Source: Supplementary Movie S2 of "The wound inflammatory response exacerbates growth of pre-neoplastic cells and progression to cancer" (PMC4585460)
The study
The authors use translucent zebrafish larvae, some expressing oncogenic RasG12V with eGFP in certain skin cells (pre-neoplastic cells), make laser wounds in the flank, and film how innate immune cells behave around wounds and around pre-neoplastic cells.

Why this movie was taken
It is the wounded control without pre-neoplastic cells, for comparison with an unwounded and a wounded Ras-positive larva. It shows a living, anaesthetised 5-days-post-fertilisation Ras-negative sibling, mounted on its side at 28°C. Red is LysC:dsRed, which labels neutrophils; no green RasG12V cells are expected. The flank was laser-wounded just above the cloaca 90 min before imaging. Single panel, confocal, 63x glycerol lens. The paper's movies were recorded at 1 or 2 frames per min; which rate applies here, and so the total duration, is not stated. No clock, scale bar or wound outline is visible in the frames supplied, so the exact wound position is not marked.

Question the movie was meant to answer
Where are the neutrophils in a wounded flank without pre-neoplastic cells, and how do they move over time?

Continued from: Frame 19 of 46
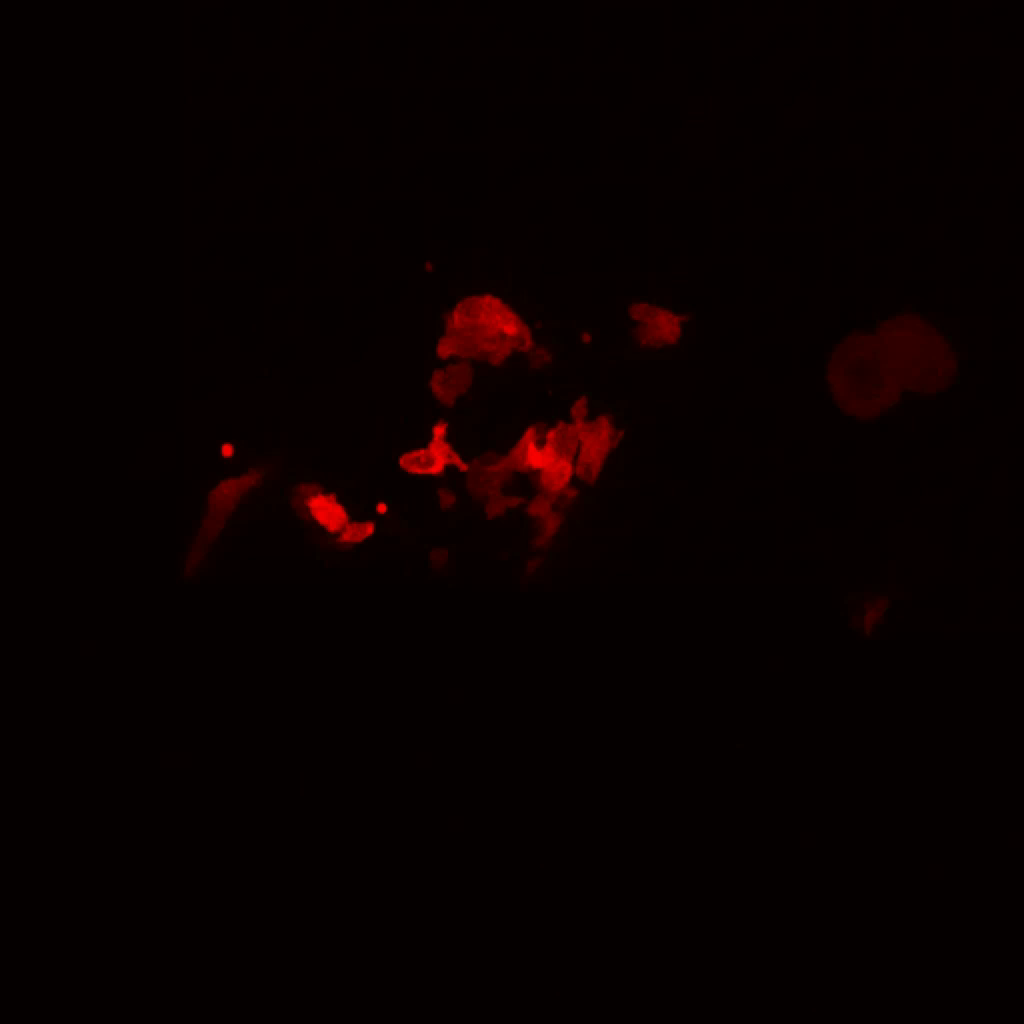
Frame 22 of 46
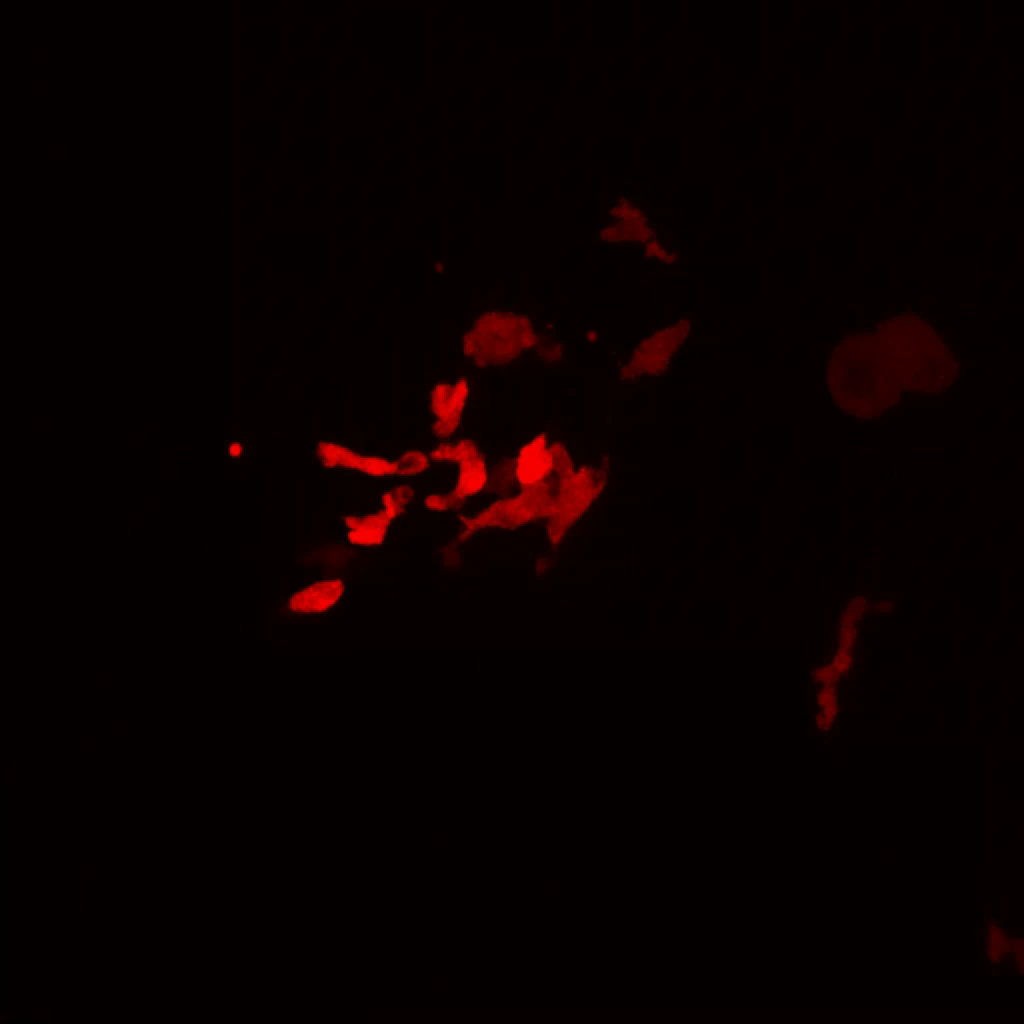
The neutrophils break into smaller, constantly changing contacts while others explore the surrounding tissue, so dispersal continues without emptying the wound-side patch. The upper dome reopens as an arch, then becomes a smaller, smoother, dimmer round body, probably as members crawl out or sink deeper. Below it, a teardrop-shaped cell and later an end-to-end pair show strong polarisation before separating. The lower group stays together, suggesting that local cues or contacts still retain some cells.

Traffic stays bidirectional. The stretched cell outside the near side probably crawls on along the patch's border by more than a body length, then is lost from view. Two roaming neutrophils appear beyond the upper clump, and one probably turns back toward the patch. Across the flank, the faint neutrophil lengthens into a beaded strand that neither approaches nor leaves the group, perhaps squeezing through tight tissue or comprising two cells, while another enters at the field edge.

A spiky neutrophil covers the nearer small round body, which is no longer separately visible. Uptake is now possible, but overlap has hidden it before.

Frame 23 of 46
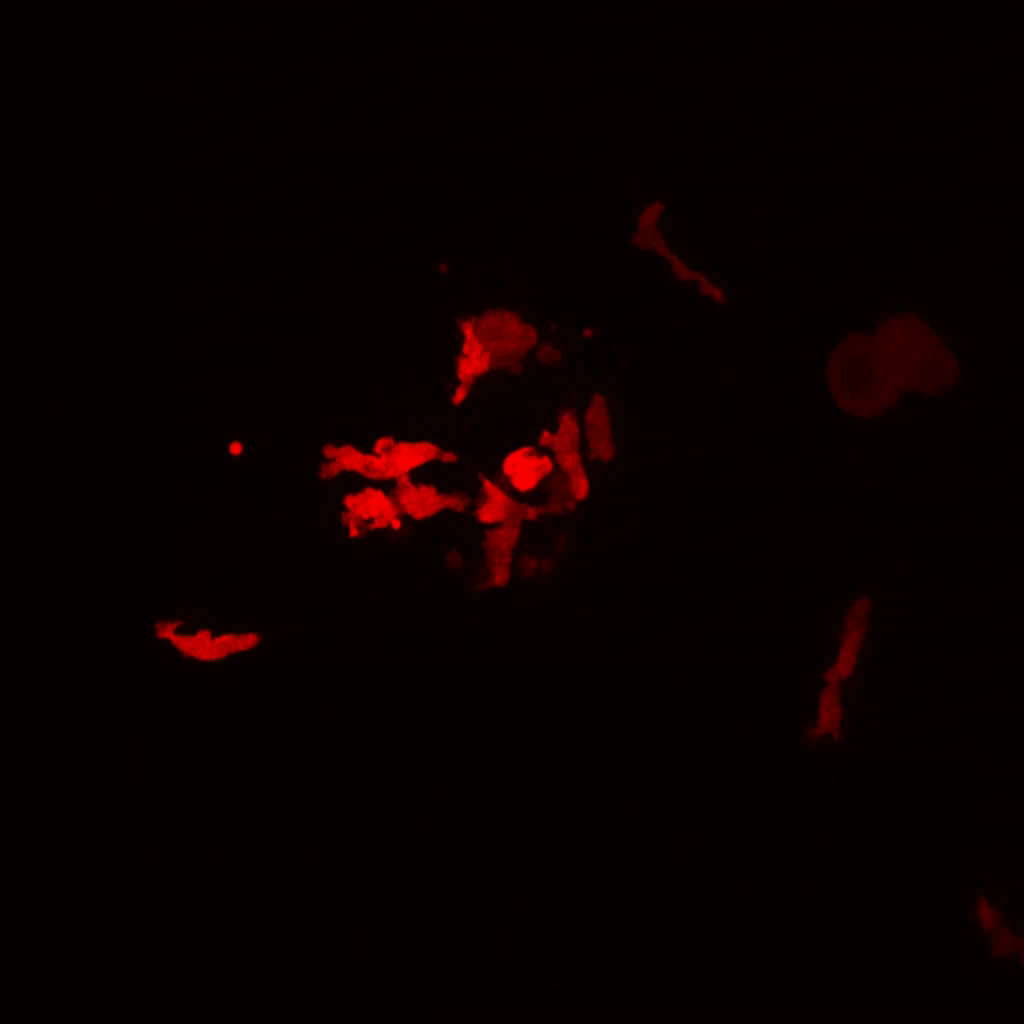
A neutrophil now makes the clearest departure so far. The smooth, isolated oval cell beside the near side of the patch is gone from its place, and a similarly bright, elongated one lies about its own stretched length farther out, its forked end pointing away. It is probably the same cell, so crawling here can be fast and outward.

Others turn back inward: the roaming cell beyond the upper clump has probably reached the patch's far edge, while its neighbour thins into a long strand, exploring outside. The bright cell below the upper round body has probably climbed onto its side. That body keeps its place and shape, so it may be a settled or dying neutrophil attracting a neighbour.

The near-side neutrophils gather into touching rows, losing the ring-shaped ends two had. Those were probably brief folds or protrusions, though vacuoles around unlabelled debris remain possible. The beaded strand now has one narrow waist, favouring two cells end to end.

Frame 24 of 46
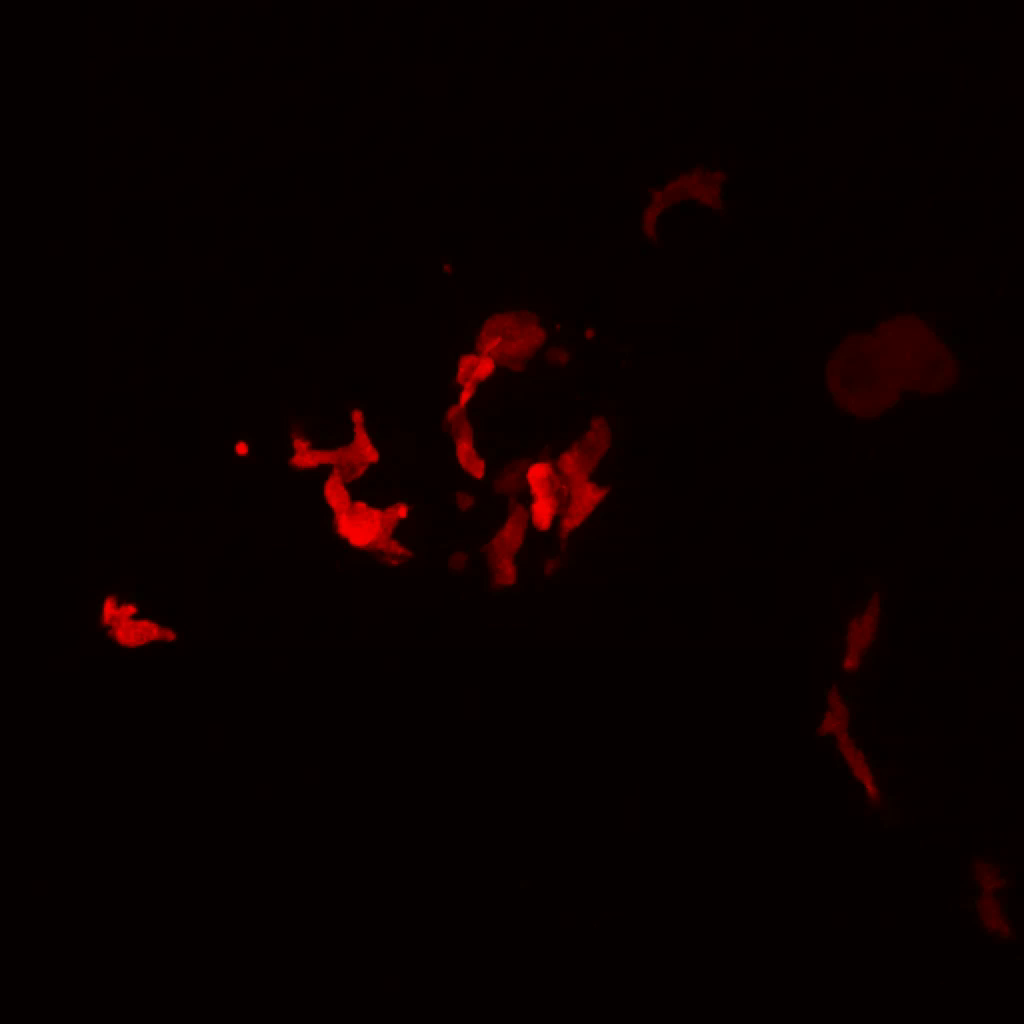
The departing neutrophil keeps going, which strengthens the case that it is leaving: the elongated cell outside the patch advances most of another body length outward, its forked end still ahead, while the small bodies shift slightly the opposite way, so drift cannot carry it. A short straight run does not prove repulsion from the wound; at zebrafish tail wounds, outward movement of the whole population fits undirected spreading better (PMC3413999). The slender cell beyond the upper clump also moves farther out and curls into an arc.

Across the flank, a gap now divides the beaded strand at its waist, so it was almost certainly two neutrophils end to end; the lower one stretches away from its partner.

In the patch, cells still hold and remake contacts. The near-side rows become a branched, touching pair with arms reaching in several directions, probably sampling competing cues. The oval far-side cell presses against its neighbour. The bright cell on the upper round body slides down its side but keeps a thin process over it, and an elongated neutrophil, of uncertain origin, lines up below, making another short-lived chain likely.

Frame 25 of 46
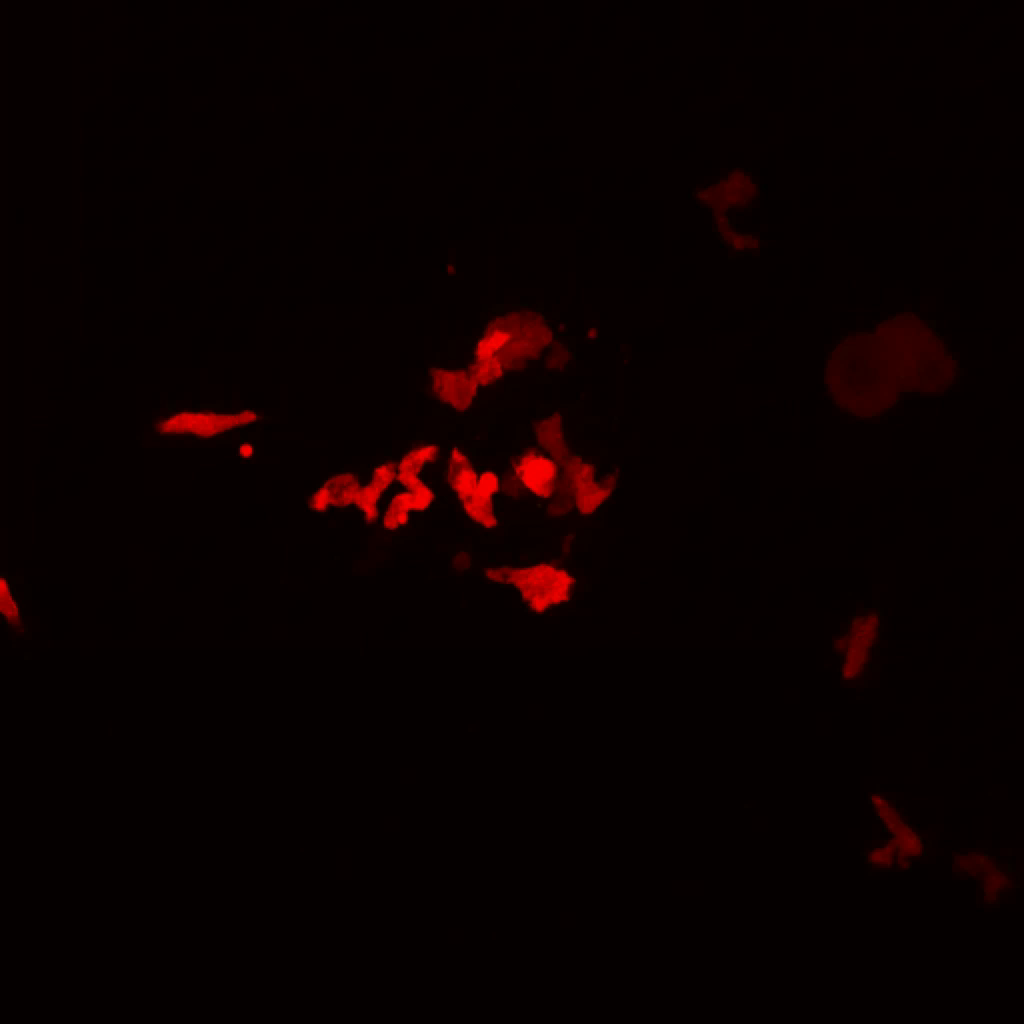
The near side of the patch is now losing neutrophils along more than one path. The departing neutrophil crawls another body length or more and is passing out of view, so it kept its direction over three intervals. A second, smooth and strongly stretched cell now lies beside the isolated small body, probably the outer member of the branched pair breaking contact and following outward. These exits fit reverse migration known from other zebrafish wounds, although the cells' later fate is unseen.

Retention persists alongside departure. The remaining near-side cells form a zigzag, touching chain reaching inward, and a forked neutrophil covers one of the inner small bodies, by overlap or possible uptake. The expected upper chain did not form; instead a bright cell lies back over the unmoving round body, with a lobed neighbour attached. At the lower edge, a broad, spiky neutrophil with a trailing process probably crawled outward or rose into focus.

Across the flank, the lower former partner moves about a body length away while the upper barely shifts, confirming two independently crawling cells.

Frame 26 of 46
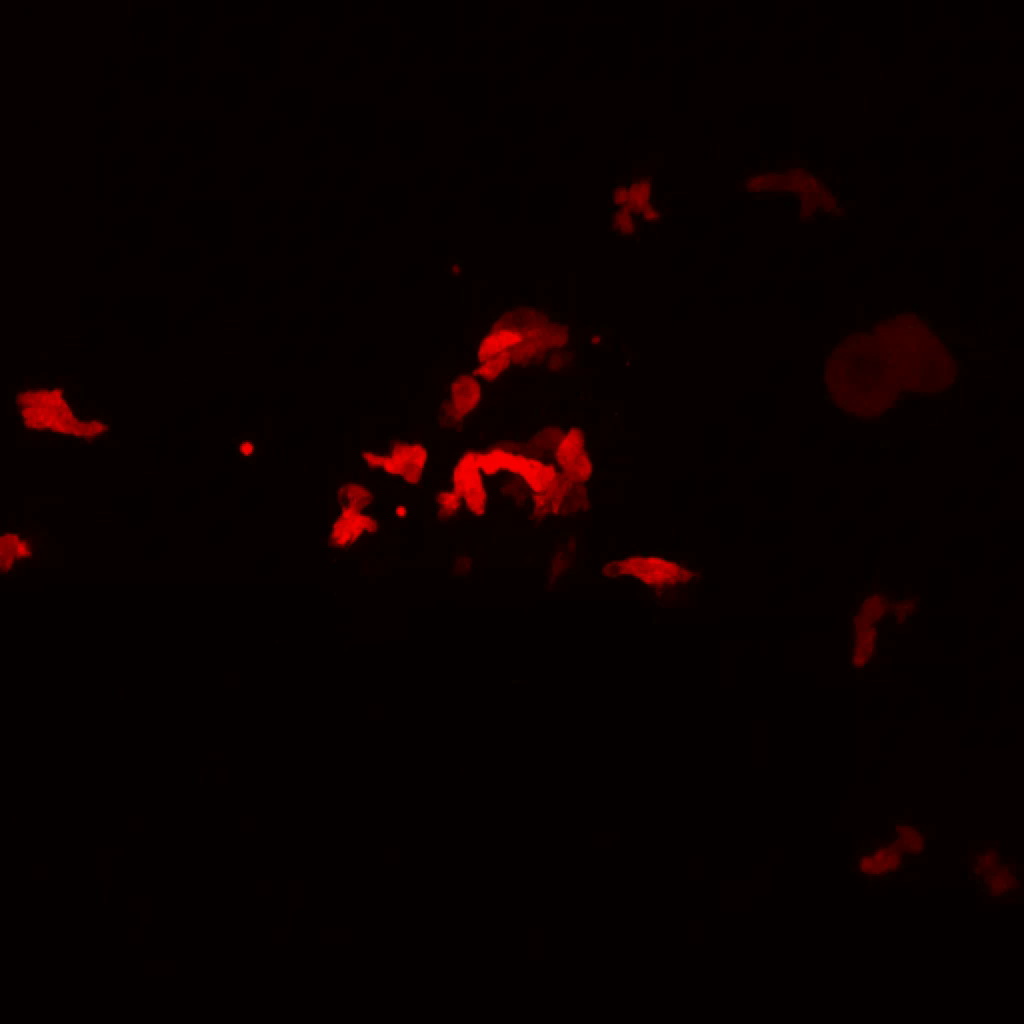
Neutrophils now leave the patch on opposite sides, so dispersal does not follow a single exit route. The near-side cell beside the isolated small body crawls more than a body length outward, with a broad front leading and a narrow rear trailing. The spiky lower-edge cell becomes a spindle and moves about a body length the other way, so outward crawling is the better reading than rising into focus. The earlier leaver lingers at the field edge.

Behind them, the zigzag chain splits into two cells, one with a ring-shaped end, exposing a small round body: overlap, not uptake. Inner neutrophils instead join into a bright arch, probably several cells end to end, so local contacts still form as others break.

The upper round body now looks streaked, with a pointed side, making overlapping cells likelier than my single settled or dying neutrophil. Beyond it, two separate cells replace the curled one: either a touching pair parted or a newcomer arrived.

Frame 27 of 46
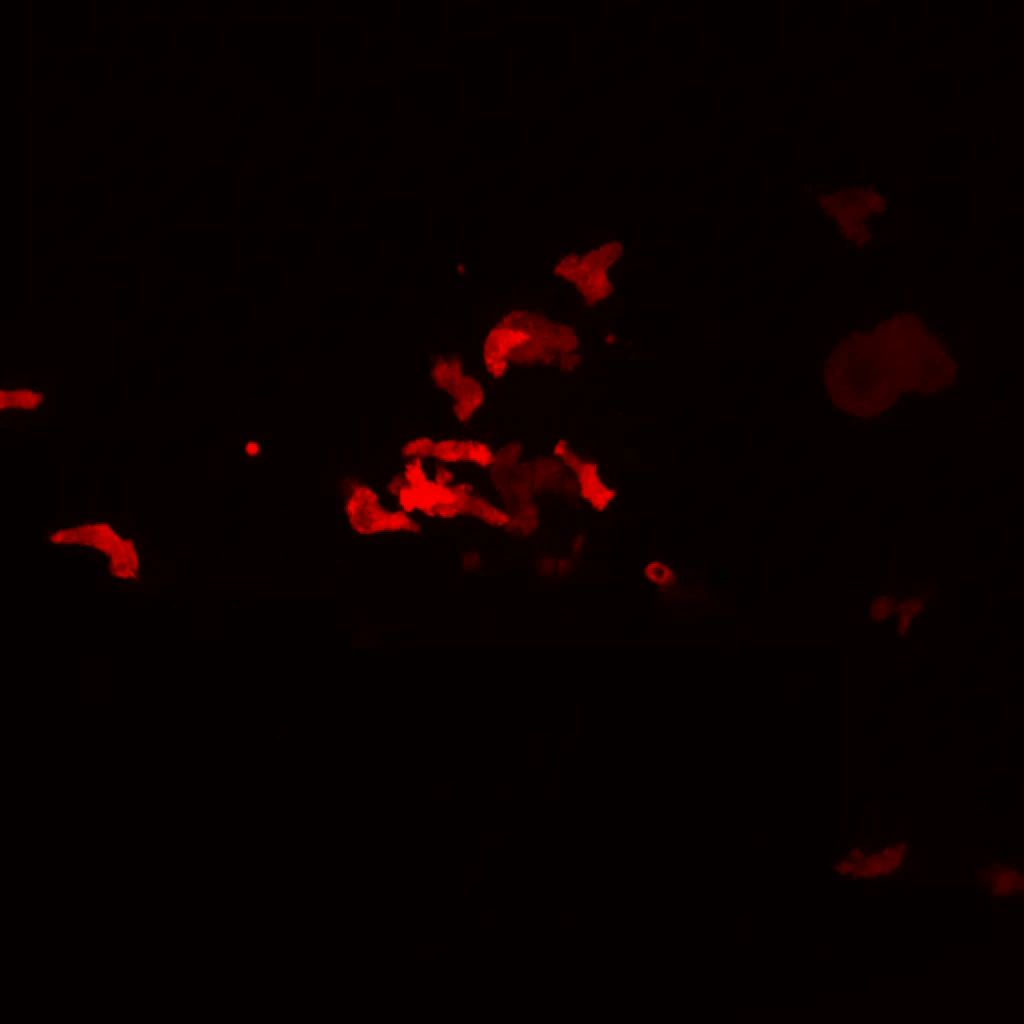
Neutrophils now go both ways at the same border of the patch, so leaving is not a one-way switch. One near-side leaver crawls on and is half out of view, while an elongated, curved cell lies inside the edge where the earlier leaver lingered. It is probably that cell turning back, which weakens my case for sustained reverse migration, although a newcomer could look the same. Beyond the upper clump, the lobed neutrophil moves more than a body length toward the patch as its neighbour moves away.

The lower-edge spindle shrinks to a small ring with a faint haze on its outward side. Its rear end was already ring-shaped, so the cell has probably dived deeper, leaving its tail in focus.

Inside, the bright arch breaks apart, exposing a dim, persistent mass, perhaps deeper neutrophils. Bright cells regroup on the near side, again covering a small round body, and the far-side cell stretches with a broad end pointing outward. Contacts clearly last only briefly, yet the patch still holds cells.

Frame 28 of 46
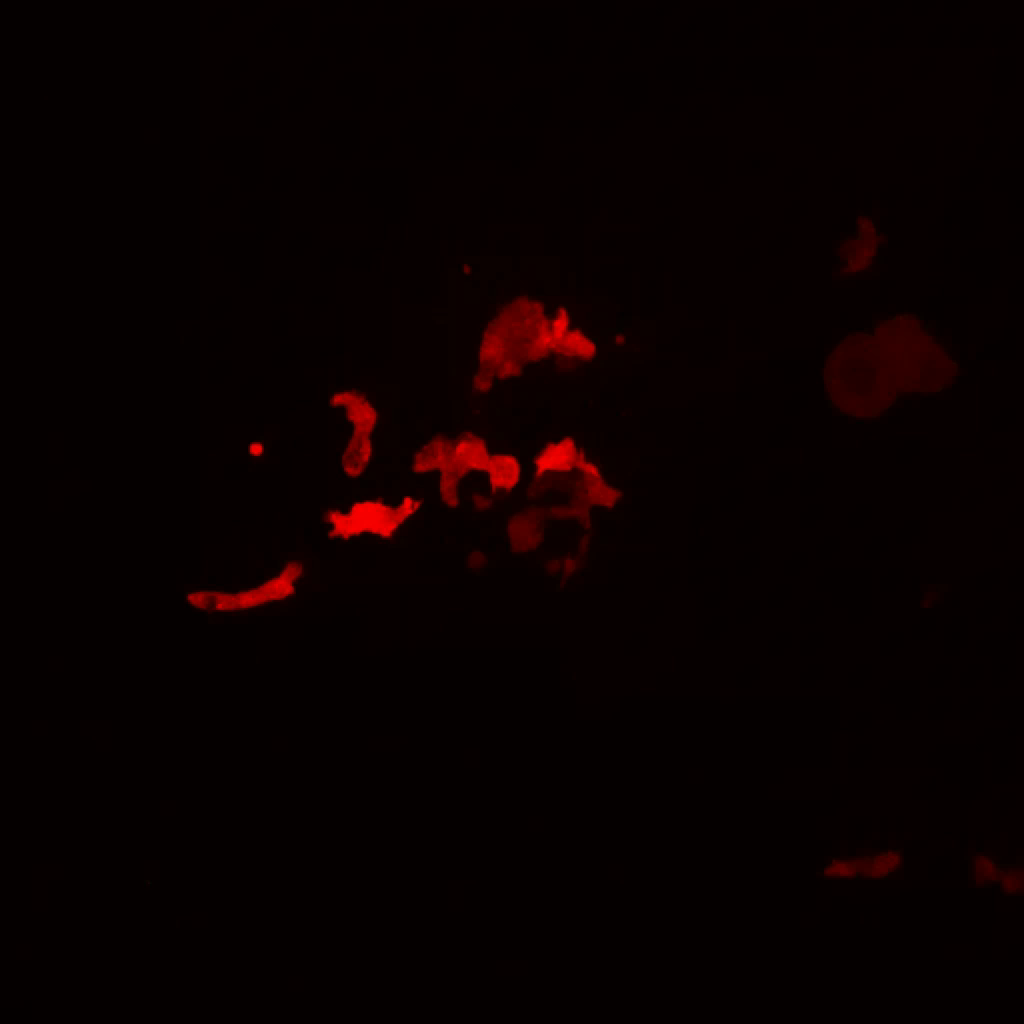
Return traffic toward the patch now looks stronger, although near-side cells also spread out. The curved neutrophil near the field edge has left its place, and a long one now lies more than a body length closer to the group, its bent end pointing inward. That supports turning back, but a near-side cell crawling outward could look the same. Another S-shaped neutrophil now stands apart beside the isolated small body, probably having come from just below the upper clump. Beyond that clump, the lobed roamer is gone and a forked cell is attached to the clump's far side, so it has probably arrived.

Inside, the dim mass opens into a rounded lobe and thin strands around an unlabelled gap, so it includes reshaping cells rather than one fixed deposit. Bright neutrophils now arch beside and above it. The small ring at the lower edge disappears, as expected if that cell finished diving deeper.

